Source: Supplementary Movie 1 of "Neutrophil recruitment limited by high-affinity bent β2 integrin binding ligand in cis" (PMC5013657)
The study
The authors use footprint (TIRF-based) microscopy in a microfluidic chamber to study the shape changes of β2 integrins, adhesion receptors, on primary human neutrophils under flow.

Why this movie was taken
It follows one typical neutrophil perfused at a wall shear stress of 6 dyn/cm2 over a surface coated with P-selectin, ICAM-1 and the chemokine IL-8. Two labelled antibodies are present in solution throughout. Red is KIM127, which binds β2 integrin when it is extended; green is mAb24, which binds when the headpiece is open; yellow is where both signals overlap. Grey outlines mark the footprint, the membrane within about 95 nm of the glass, computed from a membrane dye. All images are binary (segmented), so colour strength does not report amount. Single panel; the printed clock runs from -29 to 50 s, about 1 s per frame, with zero set by the authors from the cell's speed. Scale bar 5 µm.

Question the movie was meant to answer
Where and when do the two antibody signals appear in the footprint, separately or together, and how do they relate to the cell's movement?

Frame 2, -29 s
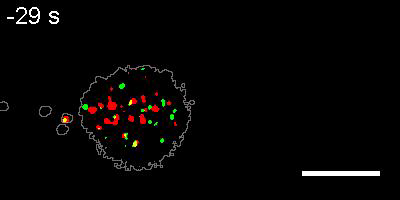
A primary human neutrophil is being pushed by flow over a surface that mimics inflamed endothelium. P-selectin, by binding PSGL-1 on the microvilli, normally supports rolling. IL-8 signals through its chemokine receptors to activate β2 integrins, which then bind ICAM-1 and slow and arrest the cell. That activation involves two shape changes, extension of the bent integrin and opening of its headpiece, and the two antibodies test whether they occur together or separately, and in what order.

The cell already presses a broad, roughly round footprint about 7 µm wide against the glass, and its integrins are partly activated well before the authors' time zero. KIM127-only clusters are the most prominent, concentrated across the middle of the footprint, so many integrins there are extended without detectable headpiece opening. Smaller mAb24-only spots suggest open headpieces on integrins that are not extended, although a threshold could hide weak KIM127. Only a few clusters carry both markers, as expected of extended, open integrins, the form known to bind ICAM-1 with high affinity. Small, separate membrane contacts on one side, one with both markers, are probably tether attachments trailing upstream. One frame cannot show motion, but the cell is probably still rolling.

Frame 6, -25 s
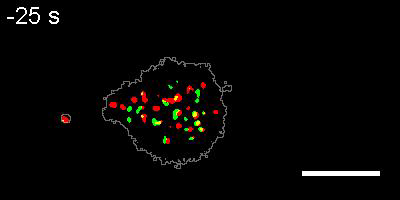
The neutrophil is still rolling, slowly and in steps. Its footprint advances only about 0.2 µm/s for two seconds, then jumps roughly 1.3 µm between -27 and -26 s and another 0.6 µm in the next second. The small contacts behind it vanish one after another, and the farthest upstream one is lost at the same step as the jump. This looks like a load-bearing tether letting go: in mouse neutrophils rolling on P-selectin, breaking a single tether gives just such a forward microjump (PMC4928115). No strand is visible here, so rear bonds under the cell could also have failed. One KIM127-positive contact stays fixed to the glass while the cell moves away, and mAb24 comes and goes there. It is probably a remaining tether anchor.

A large KIM127 cluster also stays put on the glass. The cell rolls over it, so it passes from inside the footprint to the trailing edge, where it shrinks. The rear narrows into a tail there, presumably because adhesions resist peeling. Stationary clusters do not prove ICAM-1 binding, since rolling membrane is nearly still at the contact. Fresh clusters appear in the newly placed front half, more of them carrying both markers, but extended-only and open-only clusters persist and rolling continues.

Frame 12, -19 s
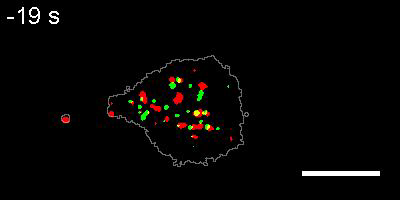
The neutrophil has slowed sharply. Its front creeps forward about 1.2 µm in six seconds, mostly in the first two, and no jump like the earlier one occurs. The rear moves only about 0.3 µm, so the footprint lengthens without widening and tapers more strongly toward the tail. Probably flow tips the body forward while rear bonds and the tether resist; active spreading is also possible.

The integrin clusters hold their places on the glass. One cluster with both markers persists throughout, a neighbouring row of KIM127 and mixed clusters fills in, and a large central cluster is mostly KIM127-only. A mAb24-only cluster also lasts for seconds, arguing against brief noise. Where mAb24 comes and goes on a lasting KIM127 cluster, headpieces may open and close, or signal may hover near threshold. Extended, open integrins probably contribute to the slowing, but overall overlap does not clearly rise. Rear KIM127 clusters are lost, and the newly placed front stays nearly empty, unlike after the earlier jump.

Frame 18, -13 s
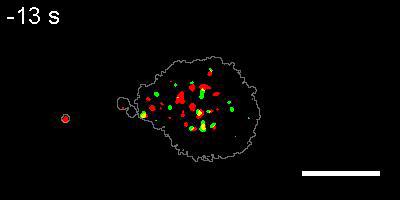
The neutrophil is still creeping, but its strained rear now gives way. The front advances about 1 µm at a fairly steady pace, while the tail holds until -16 s and then peels forward, shortening the footprint. By -13 s two small membrane contacts are left behind almost free of either marker. They may be remnants of peeling tail or new tether contacts. The old tether anchor keeps its KIM127.

At the rear, a cluster that shows mAb24 alone at -19 s has KIM127 again a second later, keeps both markers, and sits at the footprint edge once the tail retracts. It had already carried both at -20 s, so this is a load-bearing candidate whose KIM127 signal dipped, not clear evidence of opening before extension. Farther forward, the KIM127-rich row loses nearly all its overlap at -18 s, as KIM127 falls while mAb24 rises, and regains it by -17 s. Such reversals could be shape changes, integrin exchange or signal near threshold, so they do not establish an order of activation. A second rear cluster briefly carries both markers, then disappears as the edge approaches, so double-positive clusters are not necessarily stable. The new front remains sparse, with a few mostly mAb24-only spots.

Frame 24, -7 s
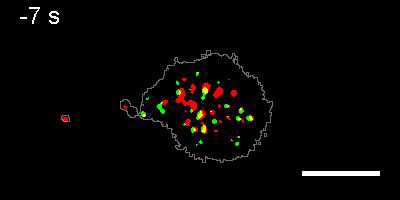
The neutrophil keeps slowing, now creeping about 0.8 µm in six seconds while its tail tip stays pinned to the glass, so the footprint lengthens again and widens slightly. A cluster carrying both markers sits at that tip throughout, shrinking but not moving, consistent with a load-bearing integrin bond, although P-selectin bonds could also hold it. The two small contacts behind also stay put and remain next to the tip, so they probably belong to a membrane strand still linked to the cell.

The front is no longer nearly empty. From -11 s it gains scattered clusters: some mAb24-only, some KIM127-only, and by -7 s several with both near the leading edge. A few look mAb24-positive first, but one begins with both and then becomes mostly mAb24. Two central mixed clusters persist, and overlap increases in one above them, while a neighbouring KIM127 cluster grows for seconds without mAb24. Extension is therefore not always quickly followed by headpiece opening. Slower movement may give front integrins longer to meet IL-8 and ICAM-1.

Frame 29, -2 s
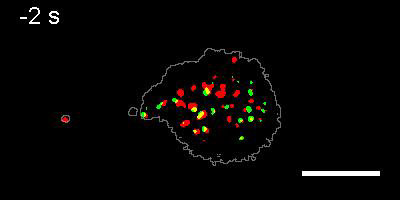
The neutrophil is now close to stopping. Its front advances only about 0.5 µm in five seconds, without a jump, while the tail tip stays pinned at a small cluster carrying both markers. The footprint also widens slightly and its contact area grows by about a tenth, so the cell may be flattening or starting to spread as well as being pushed by flow. The outer small contact behind the tail is missing by -2 s, but the distant anchor keeps its KIM127.

Integrins in the middle of the footprint hold their places. One end of the KIM127 row shows mAb24 again at -6 s and keeps it; it had carried some at -9 and -8 s, so this may be a return of open headpieces and not a first opening. A large neighbouring cluster remains KIM127-only throughout. Toward the front, mAb24-only signal is established at -6 s and lasts for seconds, with KIM127 bordering it only now and then. Another cluster alternates between both markers and mostly mAb24, so integrins there may open without stable extension, although threshold effects remain possible. The double-positive share does not clearly rise, so a few durable bonds, including those at the tail, may be enough for this slowing.

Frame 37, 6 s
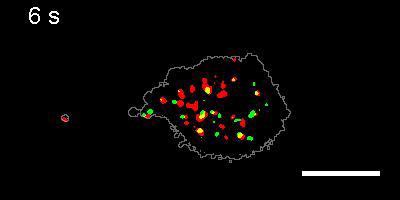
The neutrophil has almost arrested under continuing flow. Its front advances about 0.6 µm in eight seconds, mostly by 2 s, while the tail stays put. The footprint narrows slightly, so the earlier hint of spreading is not supported. By 6 s the outline of the nearby rear contact joins the tail, strengthening the case for a linked membrane strand.

Integrin activation shows no abrupt switch at time zero, though several mixed clusters become more prominent from about 2 s. A mAb24-only cluster near the front gains KIM127 at 2 s, then is mostly mAb24 again at 6 s, suggesting headpiece opening before a reversible extension. Toward the rear, a KIM127-rich cluster loses mAb24 at 1 s, regains it a second later and keeps it, while another loses mAb24 but keeps KIM127. Threshold effects or exchange of integrins could contribute. The tail-tip cluster loses detectable KIM127 at 3 s, has it back at 4 s, and nearly loses it again at 5 s, all without release. Other bonds probably share the load, including persistent mixed clusters or P-selectin.

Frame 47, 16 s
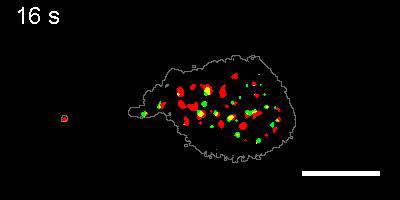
The neutrophil is now held nearly still, and its arrest seems to rest on many bonds, because individual integrin clusters keep changing while the tail stays pinned. The front advances only about 0.3 µm, mostly between 9 and 11 s, and the footprint barely widens.

Two central clusters carry both markers throughout and are good candidates for load-bearing, extended and open integrins. Another mixed cluster beside them becomes mostly mAb24 at 11 s, flickers, and is gone at 16 s without the cell slipping. The tail-tip cluster carries both markers for most of this time, with KIM127 weakest at 14 and 16 s, when it is mostly mAb24. Its KIM127 losses are therefore brief and reversible, whether through shape change, integrin exchange or threshold.

The two intermediate forms also persist. The KIM127-only row and a large neighbouring cluster stay largely without mAb24, while a mAb24-only spot between the mixed clusters comes and goes from 10 s and is largest at 16 s. Small clusters of every type appear near the leading edge, so integrin activation probably continues after the cell has slowed.

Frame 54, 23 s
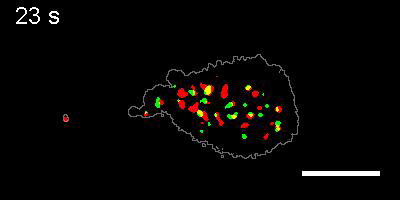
The neutrophil stays arrested under flow: the tail does not move and the front gains only about 0.2 µm, with no widening. The tail-tip cluster loses both markers at 18 s without slipping, then regains KIM127 with a little mAb24. This is stronger evidence that arrest does not depend on that cluster alone. Near the tail's base, the membrane pinches into a notch and lobe, perhaps as flow or cortical tension pulls contacts off the glass; a mAb24-only cluster there shrinks at the end.

One cluster in the KIM127 row shows KIM127 alone at 16 s, then carries mAb24 from 17 s onward. It had carried both markers at 14 and 15 s, so this is better read as headpieces closing and reopening, integrin exchange or threshold, not a first opening. Its tall neighbour remains KIM127-only. Farther forward, a mostly mAb24 cluster becomes more mixed from 21 s, after smaller overlaps, so it does not settle which change came first. Two rear-central clusters keep both markers throughout, and two mixed clusters persist near the leading edge from about 20 s, so double-positive sites are probably still being added after arrest.

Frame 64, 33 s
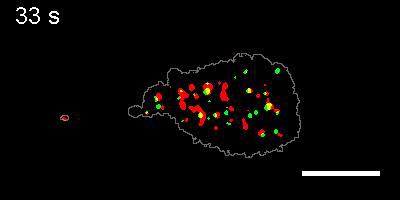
The neutrophil stays arrested. Its tail tip does not move and its front gains no more than about 0.2 µm in ten seconds without widening, so adhesion is resisting the flow with little sign of spreading. The integrins beneath it remain dynamic. Two rear-central clusters keep both markers throughout, still the best candidates for load-bearing, extended and open integrins.

Around them, neighbouring KIM127 clusters join into a band by 26 s that carries little mAb24, and the tall KIM127 cluster shows mAb24 only as a small spot at 27 s. Predominantly extended-only clusters can therefore last for tens of seconds, even in an arrested cell.

At the tail's base, a cluster switches between mAb24 alone and both markers: it is mixed at 24 s, mAb24-only at 25 s, and has KIM127 again from 26 s. Near the leading edge, a mAb24 spot overlaps KIM127 at 28 s, then fluctuates before showing strong overlap at 33 s. This could be opening before extension, but KIM127 already lay beside it. One leading-edge mixed cluster noted earlier becomes mostly mAb24 by 25 s, stays so for four seconds, and carries both again at 29 and 32 s. Double-positive sites there are thus reversible at the level of clusters.

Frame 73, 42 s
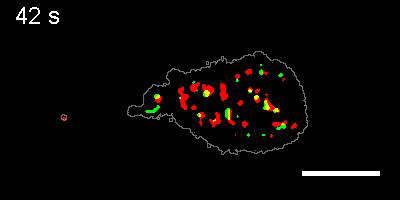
The neutrophil stays arrested, but its front now extends about 0.5 µm in nine seconds while the tail tip holds. The footprint does not widen, so flow may be pushing the body forward or spreading may be starting at the leading edge.

Integrins beneath the front half become double-positive at several sites. One cluster that had been KIM127-only for ten seconds gains mAb24 at 35 s, fitting extension then opening. Near the footprint's side a mAb24-only spot is joined by KIM127 from 34 s, but the same place carried both at 28 and 29 s, so it is weak evidence for the opposite order. Both sites keep both markers through 40 s, then show mainly KIM127 at 42 s, as if headpieces had closed on extended integrins, though integrin exchange or threshold could look the same. A larger cluster nearer the leading edge keeps strong overlap throughout.

The upper rear-central cluster keeps both markers, but its partner's overlap shrinks, making it a weaker load-bearing candidate than before. The tall KIM127 cluster remains unopened. A mAb24-only central cluster gains substantial KIM127 at 42 s, and the tail's base ends with a mAb24-only streak, so both intermediates persist in an arrested cell.

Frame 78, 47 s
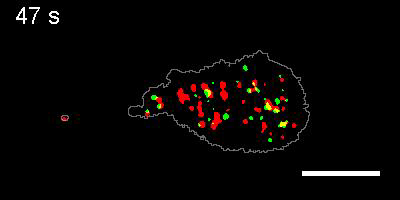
The neutrophil stays arrested, and its forward extension stalls: the front gains only about 0.1 µm and the tail tip does not move. The slight advance before this therefore has not developed into sustained spreading.

The integrins beneath it keep switching between forms. The lower rear-central cluster, double-positive for tens of seconds, loses the last of its overlap at 43 s and becomes KIM127-only, as if its headpieces had closed or open integrins had left. The cell does not slip, so that cluster was not essential for arrest. The tail-tip cluster also goes without both markers at 44 and 45 s, again without release.

The central mAb24-only cluster that gained KIM127 at 42 s loses its overlap a second later, regains only a little at 44 s and ends mAb24-only. Near the leading edge a mostly mAb24 cluster recovers strong KIM127 overlap at 44 s and largely keeps it; it had shown both at 36 and 41 s, so this is a return and not a first extension.

The larger front cluster and the upper rear-central cluster carry both markers throughout and are now the best load-bearing candidates, though P-selectin bonds may help. The tall KIM127 cluster remains unopened. At the tail's base, the mAb24-only streak shrinks to a spot and only intermittently gains KIM127.

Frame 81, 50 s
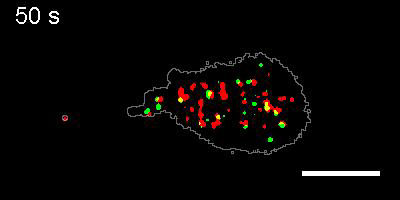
The neutrophil stays arrested to the end: its tail tip holds and its front does not advance measurably, so the bonds withstand flow while integrins beneath keep changing form. The larger front cluster and the upper rear-central cluster carry both markers throughout, remaining the best load-bearing candidates. The smaller leading-edge mixed cluster nearly vanishes at 48 s and returns at 49 s, so its double-positive state is not continuous.

Neither intermediate simply runs to completion. The tall cluster stays KIM127-only, and a spot near the footprint's side stays mAb24-only. The central mAb24-only cluster is essentially gone by 50 s, while a neighbouring KIM127 cluster shows clearer mAb24 overlap in the last frame, too late to tell lasting opening from a flicker. The tail-tip cluster goes from mostly KIM127 to mostly mAb24 without slipping, through shape change, integrin exchange or threshold effects. Overall, slowing and arrest accompanied persistent mixtures of forms, with no synchronized switch. KIM127-only area keeps the larger share and is now well above its level during rolling, so extended integrins without detected opening accumulate under the arrested cell. The movie alone cannot show which bonds bear load.

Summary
P-selectin can support neutrophil rolling by binding PSGL-1, while IL-8 signalling activates β2 integrins to bind ICAM-1 and resist flow. This neutrophil is already partly activated at -29 s, with extended-only, open-only and double-positive integrin clusters in its footprint. It jumps about 1.3 µm between -27 and -26 s, as its farthest upstream contact vanishes, then creeps. The front advances about 4.3 µm from -29 to -13 s, 1.8 µm by 6 s, and only 1.3 µm more by 50 s. The tail peels forward around -16 to -13 s, then stays pinned. The nearly round footprint becomes a teardrop about 11.5 µm long. It widens only briefly, to about 7.4 µm near -3 s, and returns to about 6.5 µm, while contact area grows from about 36 to 46 µm², mostly before time zero. Flow against rear adhesion probably shapes it more than lasting spreading does. Clusters largely hold their places on the glass, but their antibody signals keep changing. Arrest therefore probably rests on many bonds sharing load, including double-positive integrins and perhaps P-selectin, rather than on one synchronized switch.

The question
Partly answered. KIM127 and mAb24 appear separately and together from -29 s onward, and overlap far more than mAb24 clusters displaced at random would (about 38% versus 10% of mAb24 area). KIM127 dominates the central and rear footprint. The newly placed front is sparse at -13 s, then gains clusters of every type from -11 s, including more double-positive sites by 33 and 50 s. The double-positive share of labelled area rises from about 10% before -20 s to about 14%, then does not jump at time zero. KIM127-only area grows most, by about 70% from the first to the last seconds, while mAb24-only area falls slightly. Some sites gain mAb24 after KIM127 (35 s) and others KIM127 after mAb24 (2 s), but many apparent gains are returns. Newly double-positive sites followed KIM127 alone more often than mAb24 alone (19 to 6), yet running time backward gives nearly the same ratio (15 to 4), so both routes are possible but the movie does not establish a direction. Single-cell, thresholded images cannot follow individual integrins, exclude exchange, or show which bonds cause arrest.

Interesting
First, a small rear contact keeps KIM127 at a fixed place through 50 s, shrinking late, while its overlap with mAb24 disappears after about -15 s. It may be a tether anchor or a detached membrane fragment. In the companion 3D view at time zero it is a separate small hill with no visible ridge to the cell, but a strand above the imaged depth would be missed. Imaging the membrane above the footprint and severing any strand would test it.

Second, the cell does not slip when clusters change: the tail-tip cluster loses both markers at 18 s and at 44-45 s, and a rear-central cluster that was double-positive for tens of seconds becomes KIM127-only from 43 s. Load is probably shared, with moderate confidence. Blocking P-selectin or ICAM-1 after arrest, with traction sensors, could identify the bonds.

Third, the tall KIM127 cluster stays almost entirely unopened for tens of seconds, while some mAb24-only sites last for seconds. A later review describes extended, closed integrins as binding ligand on the opposite surface weakly, and bent, open ones as binding ligand on the same cell and so restraining adhesion (PMC9564206); this movie cannot show either. Confidence is moderate for persistence and low for function. Unthresholded imaging, antibody titration, single-molecule tracking and blocking neutrophil ICAMs would help.

